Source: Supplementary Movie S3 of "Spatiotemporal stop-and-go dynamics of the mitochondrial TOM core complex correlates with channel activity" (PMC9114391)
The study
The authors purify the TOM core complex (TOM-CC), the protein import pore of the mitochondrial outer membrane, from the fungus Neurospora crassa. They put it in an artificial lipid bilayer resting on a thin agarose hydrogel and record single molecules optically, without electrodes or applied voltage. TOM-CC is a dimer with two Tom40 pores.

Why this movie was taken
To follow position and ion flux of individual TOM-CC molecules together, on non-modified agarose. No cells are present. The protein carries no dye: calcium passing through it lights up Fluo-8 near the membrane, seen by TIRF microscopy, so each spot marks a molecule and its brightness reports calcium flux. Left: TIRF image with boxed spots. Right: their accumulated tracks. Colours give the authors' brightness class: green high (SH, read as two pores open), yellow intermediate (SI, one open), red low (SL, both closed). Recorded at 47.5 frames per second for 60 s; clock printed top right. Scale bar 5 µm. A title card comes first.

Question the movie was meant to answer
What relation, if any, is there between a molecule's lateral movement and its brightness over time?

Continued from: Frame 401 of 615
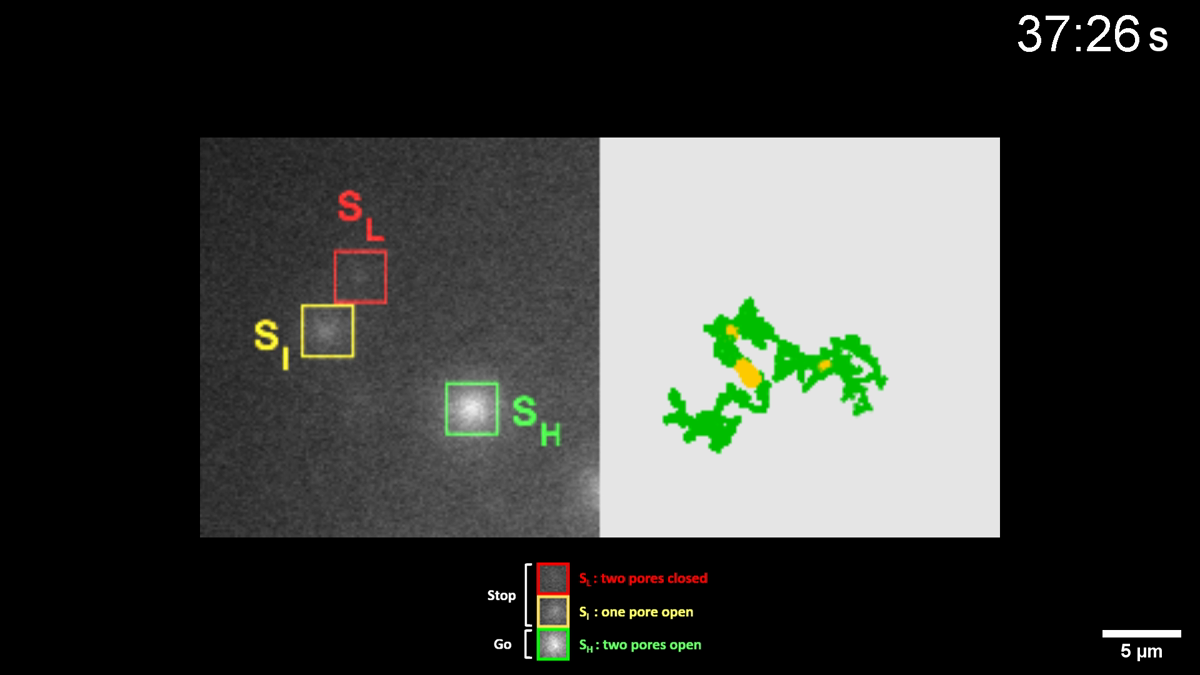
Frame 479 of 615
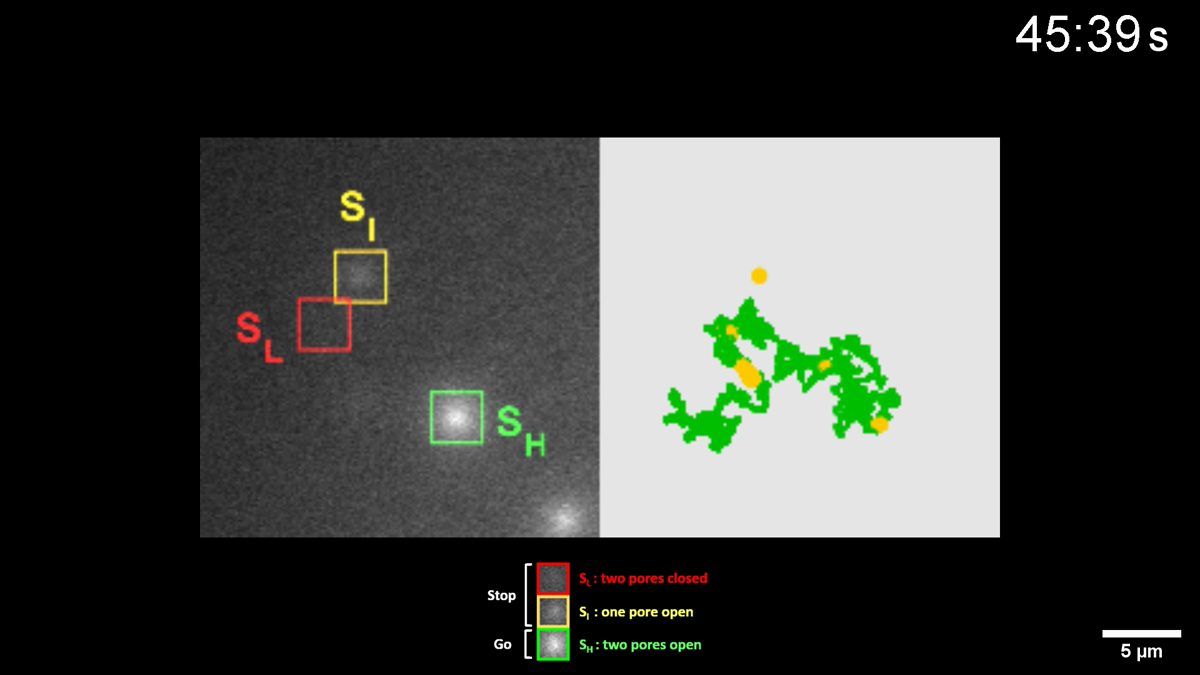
Two immobile TOM-CC complexes have switched levels without measurable travel. By 44.6 s the neighbour loses its long-held SI glow and becomes SL. About 0.7 s later, at 45.3 s, the former SL site, about 4 µm away, brightens to SI as an isolated spot in the tracks. SH is about 8 µm or more from both, so spillover and masking are unlikely, and the faint SL site probably always held a complex. A Tom40 pore can apparently open or close while the dimer stays held, so its flux is not fixed by stopping; only the fully open state may need freedom to move. The closeness in time is probably coincidence, though a dark hop from one site to the other is possible.

The mobile dimer closes too. It is SL at 45.3 s, SI at 45.5 s and SH by 45.7 s, with the edge molecule bright throughout. Its box moves about 0.6 µm in each of the first two 0.2 s intervals and about 1.6 µm in the third, so no arrest is evident. An SI patch near 38.9 s marks a visit of under 0.2 s with full SH flux on either side. Conversely, from 40.6 to 41.5 s it stays within about 0.6 µm at full flux, so slow motion alone does not mean closure.

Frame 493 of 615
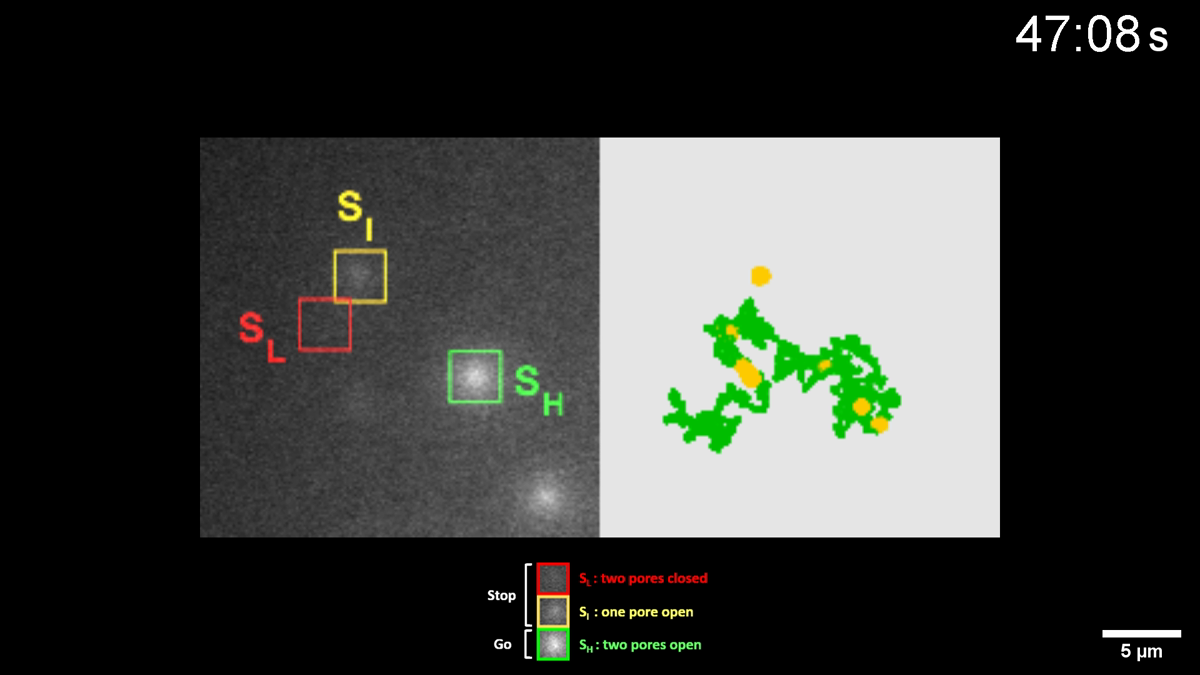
The mobile TOM-CC dimer makes another short visit to intermediate permeability, slows, and then diffuses on, as if one Tom40 pore closed and soon reopened. It is at nearly full SH flux at 45.9 s, scored SI at about half that level at 46.1 s, and SH again at 46.3 s, leaving a compact SI patch. It moves only about 0.15 µm into the dip and 0.35 µm out of it, then about 0.85 µm as it reaches full brightness. Of its brief dips this is the clearest to come with slowing, which suits a short agarose contact but not which causes which. The edge molecule keeps its brightness through the dip, so a shared focus or illumination change is not the cause.

The isolated SI complex holds its site and weak flux, so its new level has lasted. The SL complex is scored SI once, at 46.3 s, without a visible glow, so this is probably noise at the class boundary and no evidence of gating. The edge molecule keeps conducting while it drifts about 2 µm inward.

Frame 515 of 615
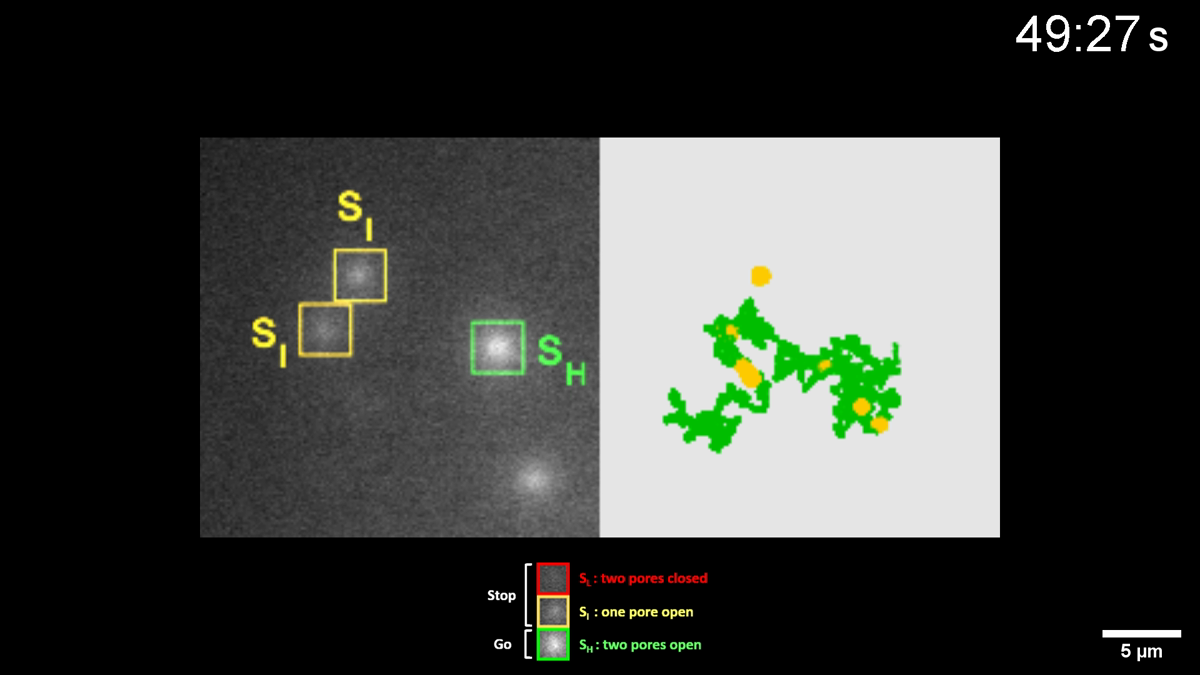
The held neighbour has regained calcium flux without leaving its site, as if one Tom40 pore reopened after about 3.6 s of mostly SL scoring. Its Fluo-8 glow is absent at 48.0 s and back at its old SI level at 48.2 s, an abrupt step. It then drops to SL for a single view at 49.3 s and returns. SH is more than 8 µm away, so spillover is unlikely. Both held sites now glow together, about 4 µm apart, so the dark hop I left open earlier is improbable: there are two complexes.

The second complex, still scored SI, brightens nearly threefold at 49.1 s and stays there, while the first does not, so shared illumination or focus is a poor explanation. It had been dimmer than the first and is now brighter, so SI covers more than one flux level while a complex is held. Switching thus needs no measurable travel, and neither complex reaches SH while held.

The mobile dimer stays at full flux while its displacements vary from about 0.4 to over 2 µm, adding only SH track. Small steps without dimming argue against a tight link between slow motion and closure; many are probably ordinary diffusion and not capture by agarose.

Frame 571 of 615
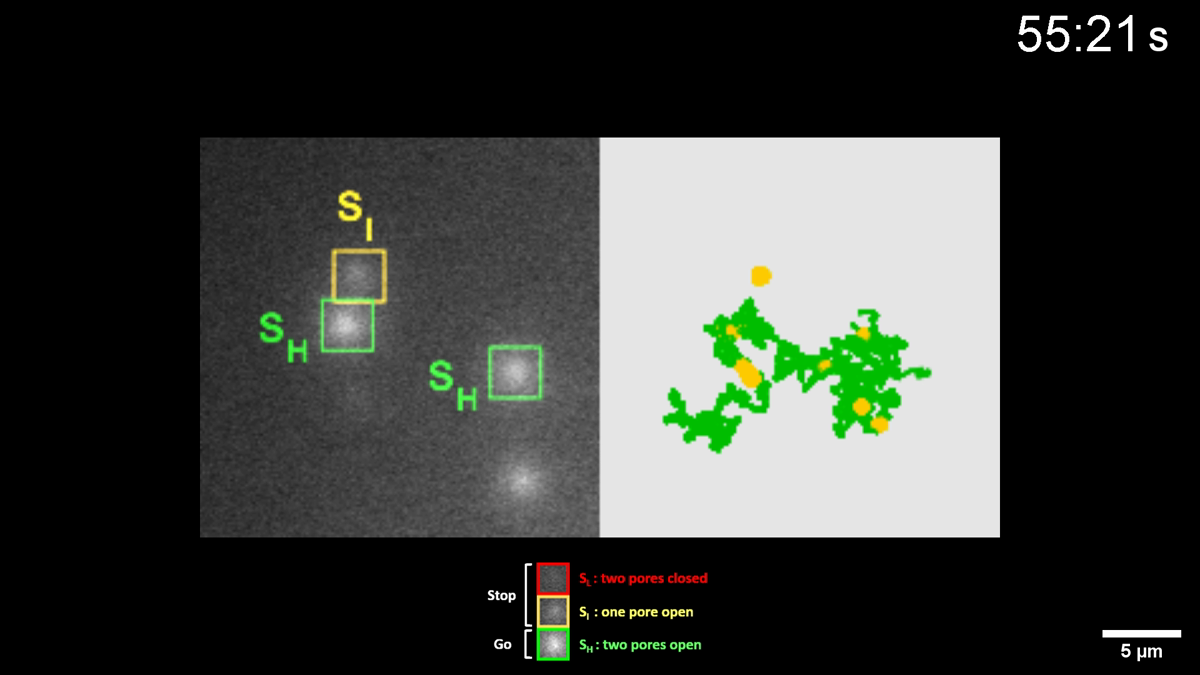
The long-held neighbour has opened fully and begun to move, the second such release after the one at 17 s. It is SI at its site at 53.7 s, after one weak view at 52.5 s. By 53.9 s it shines as SH, shifted about 0.8 µm. The other SH molecule is more than 8 µm away and the second held complex stays mainly SI, so spillover and shared illumination are unlikely. The dimer has probably come free of the agarose with both Tom40 pores open; opening and shift fall in the same 0.2 s, so their order stays unresolved. The release is not clean: the complex stays within about 1 µm of its site, falls back to SI at 55.0 to 55.2 s, then is SH again by 55.4 s as it moves off. Another complex appearing beside it is possible, though no bright one was nearby before.

The mobile dimer closes for longer than before: SI at 50.5 s, SL from 50.8 to 51.2 s, SH by 51.4 s about 1.7 µm from its SI position. Its box shifts about 0.5 µm per 0.2 s while dark, so no arrest is evident. As it darkens, the second held complex, which had been brighter within SI, drops to a level near its neighbour's. The edge molecule, bright yet confined within roughly 2 µm, shows that strong flux need not mean long travel.

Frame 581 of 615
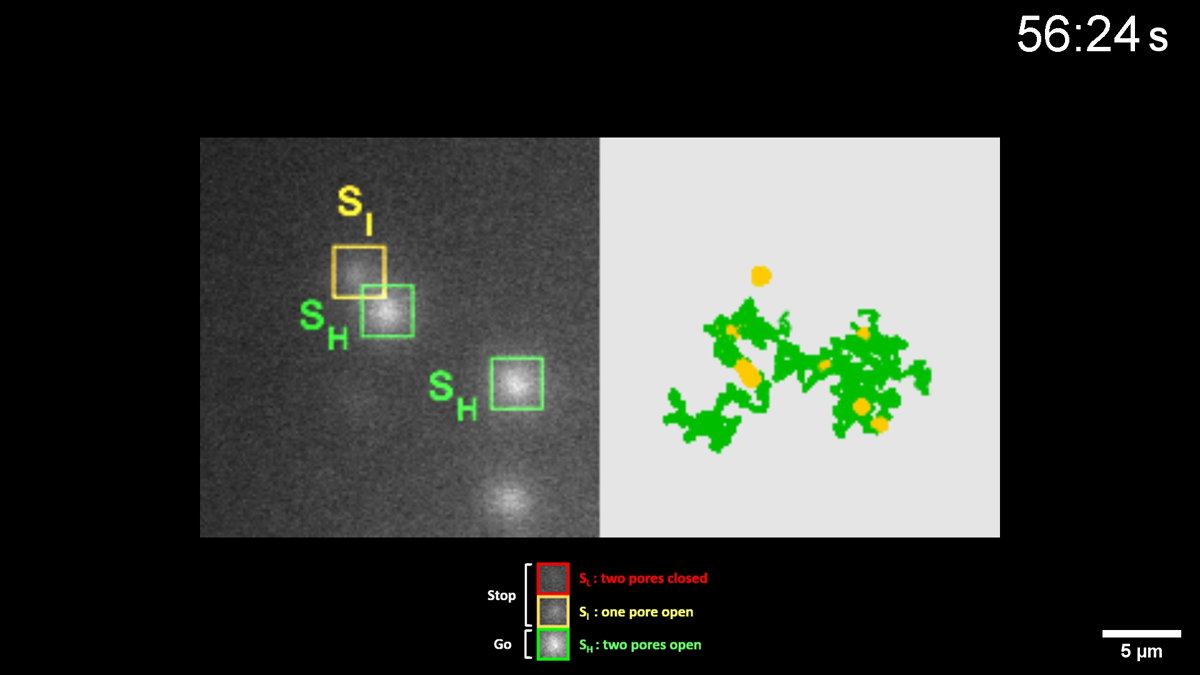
The released TOM-CC dimer is now clearly diffusing while it passes calcium at the SH level, probably with both Tom40 pores open. It travels about 2.7 µm from its previous position in one second, in steps of roughly 0.6 to 1.4 µm, and adds only SH track. No distinct Fluo-8 glow remains at its old SI site, now about 3.7 µm away, although its label partly covers that spot. This weakens the alternative that another bright complex had been masking a still-anchored one, but a held dimer that closed would look dark too. Earlier SI glow had persisted at the site for long stretches, so release with opening is the better reading.

The second held complex keeps weak SI flux within about 0.3 µm as SH passes 3 µm away, where spillover may add a little. The other SH molecule jumps nearly 2 µm, then steps back, ending only about 0.7 µm from its start at full flux. Net displacement alone is therefore a poor test of arrest.

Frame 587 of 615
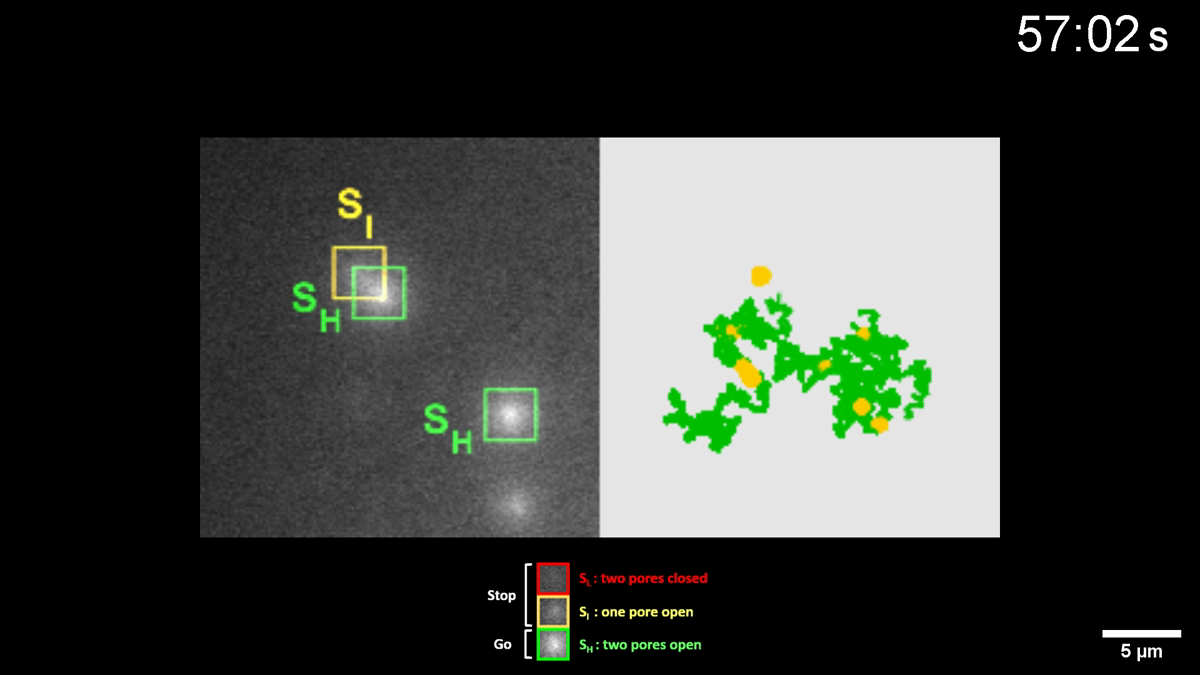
The released TOM-CC dimer keeps diffusing with strong calcium flux, probably with both Tom40 pores open, and has approached the complex that still appears held. Its distance from that neighbour shrinks from about 3 to 1.8 µm, and it adds only SH track. One step of about 0.2 µm lies between steps of 0.8 and 0.9 µm, with no lasting drop in brightness, so a short hesitation need not mean capture by the agarose.

The held complex stays scored SI within about 0.3 µm, but its glow merges with the SH plume, so its own pore state can no longer be read independently.

The other SH molecule diffuses about 2 µm, and its final step of only 0.3 µm comes at full flux. Nearby, the edge molecule dims by 57:02 while shifting about 0.5 µm. SH stays bright, so uniform fading is unlikely, but one weaker view cannot separate brief pore closure from noise or local focus.

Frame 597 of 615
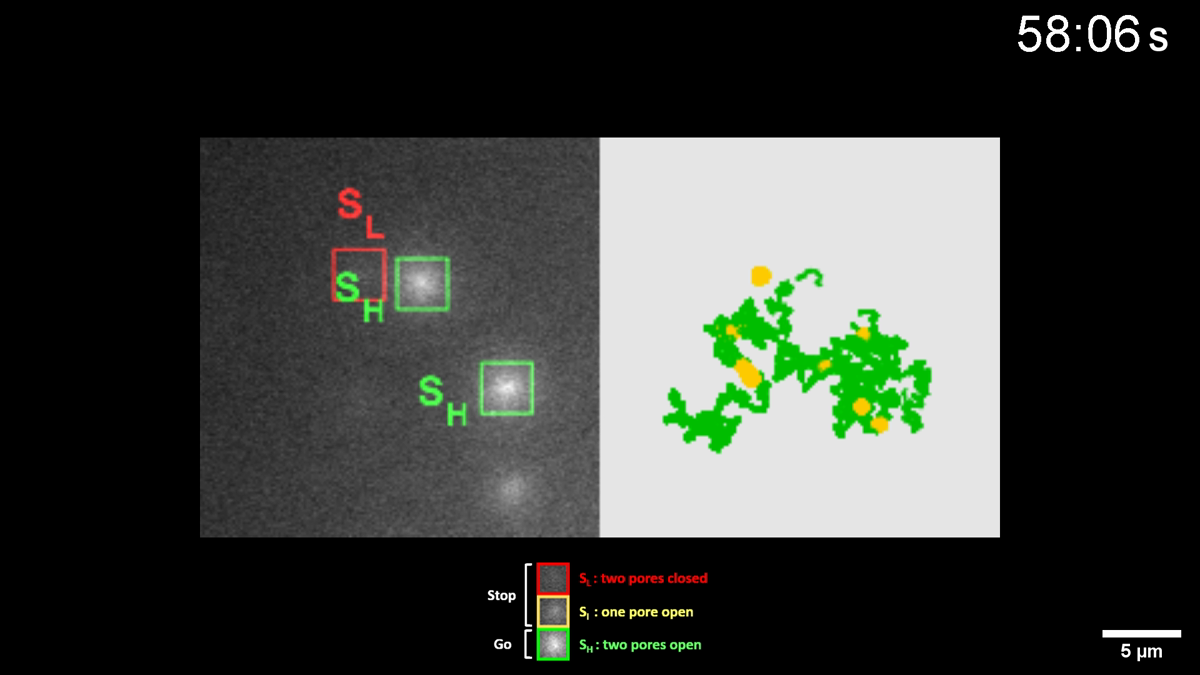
The released TOM-CC dimer appears to have closed and reopened within 0.4 s, while continuing to travel. Its Fluo-8 plume is strong at 57:28 and gone at 57:40. SH flux is back by 57:53, about 1.9 µm from where it was last seen, followed by another 1 µm or so. Its track resumes after a gap, so the pause-free reading is untested: the dark complex could have stopped briefly and moved just before or after. At 57:40 both boxes sit on the held complex. Real capture there would require a leap of about 3 µm in the next 0.2 s, so the label probably jumped to the only nearby glow. A different molecule opening at the new place remains possible.

With the plume gone, the held complex's own weak flux shows clearly at 57:40. That glow fades to SL by 58:06 at the same site, as if its last open Tom40 pore closed without travel. The other SH molecule keeps conducting strongly, so a general loss of illumination or calcium is unlikely.

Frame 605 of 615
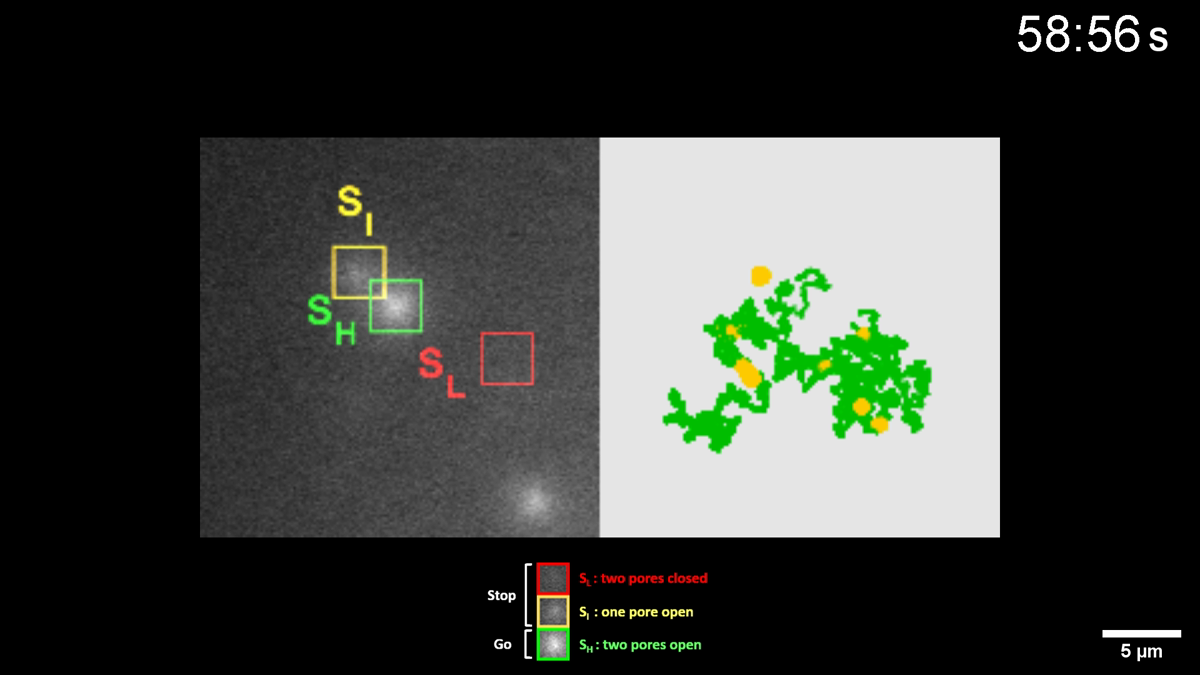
The long-mobile TOM-CC dimer has lost its calcium flux, probably by closing both Tom40 pores. Its Fluo-8 plume was strong at 58:44 and is undetectable and scored SL at 58:56, about 0.2 s later. Flux and illumination persist for the other SH molecule and the edge molecule, so the loss is local. The SL box lies about 0.9 µm from the last bright position, so the complex probably moved before going dark. The box cannot show that it then stopped, and damage or loss of the complex remains possible until it reopens.

The held complex regains a glow of its own by 58:18 and keeps it to 58:56 at the same site. The closure I reported at 58:06 therefore lasted well under half a second, or was only noise at the class boundary, though spillover from SH about 3 µm away may help the SI score.

The released dimer conducts strongly through steps of about 1 and 1.6 µm. The edge molecule brightens as it moves about 1.5 µm, then barely shifts while still bright.

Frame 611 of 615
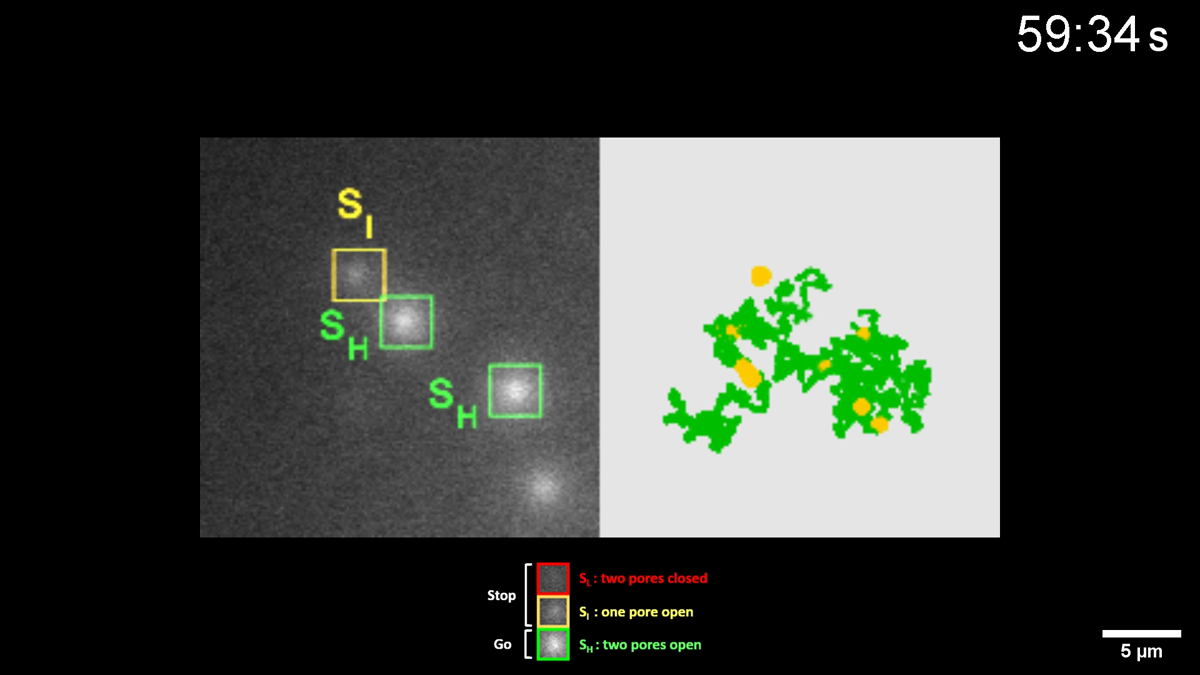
The long-mobile TOM-CC dimer has reopened, so its closure was reversible and the damage or loss I left open is unlikely. It is SL at 58:56 and 59:09, then conducts as SH by 59:22, about 0.3 µm from the last dark box, and moves about 1 µm further at full flux. Its box also shifted about 1 µm while dark, so the closed state shows no clear arrest, though a dark molecule is poorly localised.

The released dimer makes a briefer dip, probably a short pore closure. It is scored SL at 59:09 after about 0.3 µm, yet a glow near the usual SI level remains in its box, partly perhaps from the held complex beside it, so one pore may have stayed open. It then recovers and takes steps of 0.5 to 0.6 µm. The held and edge complexes still glow at 59:09, which argues against an illumination failure. With that plume dim, the held complex's SI flux is clearly its own.

Lasting arrest thus goes with lower flux, but brief closures are not reliably stops, and order remains unresolved.

